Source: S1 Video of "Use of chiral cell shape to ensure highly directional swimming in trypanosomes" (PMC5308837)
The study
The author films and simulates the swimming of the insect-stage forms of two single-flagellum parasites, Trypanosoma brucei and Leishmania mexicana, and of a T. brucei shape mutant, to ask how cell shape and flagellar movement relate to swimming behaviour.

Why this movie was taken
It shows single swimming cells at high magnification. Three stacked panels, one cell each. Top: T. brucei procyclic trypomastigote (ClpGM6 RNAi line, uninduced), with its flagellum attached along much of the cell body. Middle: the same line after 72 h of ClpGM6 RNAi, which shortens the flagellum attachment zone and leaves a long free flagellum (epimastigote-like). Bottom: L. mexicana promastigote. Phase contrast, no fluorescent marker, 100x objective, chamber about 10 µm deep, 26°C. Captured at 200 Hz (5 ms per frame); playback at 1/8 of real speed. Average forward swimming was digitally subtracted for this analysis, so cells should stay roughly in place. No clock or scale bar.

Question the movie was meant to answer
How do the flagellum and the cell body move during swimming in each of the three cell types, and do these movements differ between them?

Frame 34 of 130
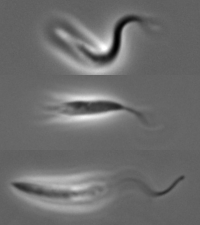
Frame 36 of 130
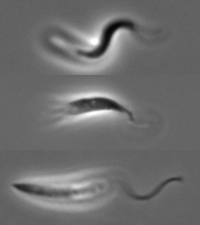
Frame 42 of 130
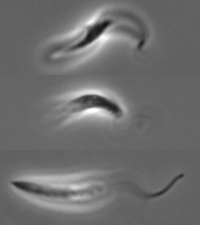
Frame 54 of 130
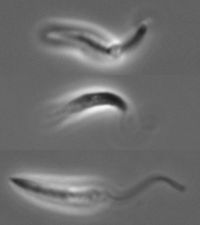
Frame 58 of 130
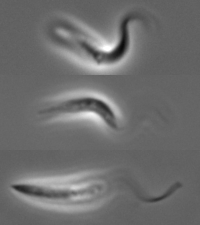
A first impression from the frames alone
Only one of the two opposing bends becomes a sharp out-of-plane fold. Seen: once per beat (frames 30, 54-58, 81-85, 107-111, starting again at 130) the bend to one side forms a V with a gap or bright spot. The opposite bend (frames 23, 48, 74, 100, 126) passes the body as a smooth arch. A symmetric wave on a uniform beam would treat both sides alike. Inference: the laterally attached flagellum may make the body easier to fold, or twist, toward one side. A tilted but symmetric 3D wave is the main alternative.

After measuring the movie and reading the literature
Trypanosome's one-sided fold fits body rotation
In one filmed trypanosome a fold seems to form on one side only, but frames half a cycle apart are near mirror images with the focused end exchanged, which fits the twisted, turning cell that the source paper already describes.

Some tests this claim needs cannot be run here. One focal plane gives neither torsion nor the sign of depth, and cannot separate full rotation from rocking. There is one trypomastigote and no other movie.

The cell does look lopsided. Every 25-26 frames (about 7.8 Hz) its downward bend forms a V with a gap or bright spot; this is seen in 4 of 4 complete cycles after frame 26. The spot lies clearly on the fold in only 2 of those 4, and is strongest late, while focus drifts.

The first reader compared an early V with an arch already further back along the body. In 12 phase-matched pairs of hand traces over 3 cycles, the V is sharper in 5 and the arch in 7, with means of 2.9 and 3.1 deg/px. My earlier impression, from one cycle, that the arch is sharper also failed. At V onset, one pair (78 v 92) does favour the V. The arch also leaves focus: its anterior goes hollow or blurred.

A frame flipped upside down matches the frame 13 later better than the unflipped one does in 117 of 117 pairs, and in 116 of 117 by a measure insensitive to focus. The mirrored bend has its focus shifted from anterior towards posterior in 25 of 25 pairs over 5 cycles, though with little actual sign reversal in cycles 1-2. These frames overlap in time and come from one cell. Against equivalence, the full-cycle match is better than the mirror match in 104 of 104 frames, and the gap stays on one side. A small intrinsic asymmetry is therefore possible; focus drift and a ratio not exactly 2:1 are ordinary alternatives.

The source paper gives the likely cause. It fits a 15.4 Hz beat and 7.72 Hz rotation of a chiral body to a trypomastigote that appears to be this cell, and simulates defocus for both V and arch. On that model 'once per beat' is once per rotation, and the two image sides are successive beats seen from opposite sides, not opposite sides of the body. Its Fig 3A prints both shapes. Two further papers that I opened in passages, on bloodstream and procyclic forms, also report rotation.

Seen: recurrence, mirroring, relative focus exchange. Untested: rotation itself, where the flagellum lies at the fold, and the cause of the spot. For this one cell, the appearance is real, one-sided compliance is not supported, and the ordinary explanation is already in the paper.

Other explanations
1. Symmetric tilted or 3D wave without full rotation, including rocking between opposite twists (bihelical model). For: half-period mirroring and focus exchange are expected here too, so none of my tests excludes it. Against: not from my data; the source paper says posterior reorientation did not appear oscillatory, and other studies report rotation and reject the bihelical mode. 13%. A regular half-period-symmetric wave would also make the bends equivalent.
2. First reader's reading: the laterally attached flagellum makes the body fold or twist more easily to one side. For: one-sided gap in 4 of 4 cycles; mirror match below full-cycle match in 104 of 104 frames; V sharper at 78 v 92. Against: V sharper in only 5 of 12 pairs; both bends leave focus; under 2:1 rotation the two image sides are not opposite sides of the body. Flagellum position is not visible, so the proposed cause is untested. 6%.
3. Acquisition artefact for the V itself. Against: regular recurrence, few saturated pixels. 1%. Defocus may still make the bright spot.

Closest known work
Nearest: PMC5308837 (source, opened in passages and figures). Same: procyclic trypomastigote, apparently this cell; chiral body, rotation, defocus used as depth. Differs: no remark on the one-sided gap. Left as new: only the count-based mirror and focus check, no new biology.
PMC3499580 (opened, passages): bloodstream form; unidirectional rotation, flagellum winds about 180 degrees round the body, defocus read as depth; about 25 degrees per stroke, much slower per beat than here.
PMC6737910 (opened, passages): 3D multifocal imaging of procyclic forms; forward swimmers rotate, incompatible with a bihelical beat.
PMC4288712 (opened, passages): simulated half-turn attachment gives a chiral, rotating body.
PMC12136433 (opened, passages): 2025 model; complex beat where the flagellum wraps the body.
PMC2780783 (bihelical kinks): could not be opened; known from its title and citing papers.

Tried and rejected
Automatic centrelines from the halo envelope ran off the body and were dropped. A one-cycle hand trace suggested the arch was the sharper bend; tracing 12 matched pairs did not support a consistent difference, so that claim was withdrawn. In cycle 4 the pairs are 14 frames apart, in the others 13. Traces through the blurred parts are judgement, with 1.2 px jitter as the error. Blob and top-hat detectors picked up halos and edges. The contrast-inverted overlay added nothing. Neighbouring frames are not independent, so the 117, 104 and 25 counts come from 5 cycles of one cell. The 15.6 Hz peak is also a harmonic of 7.8 Hz and does not prove two beats per rotation.

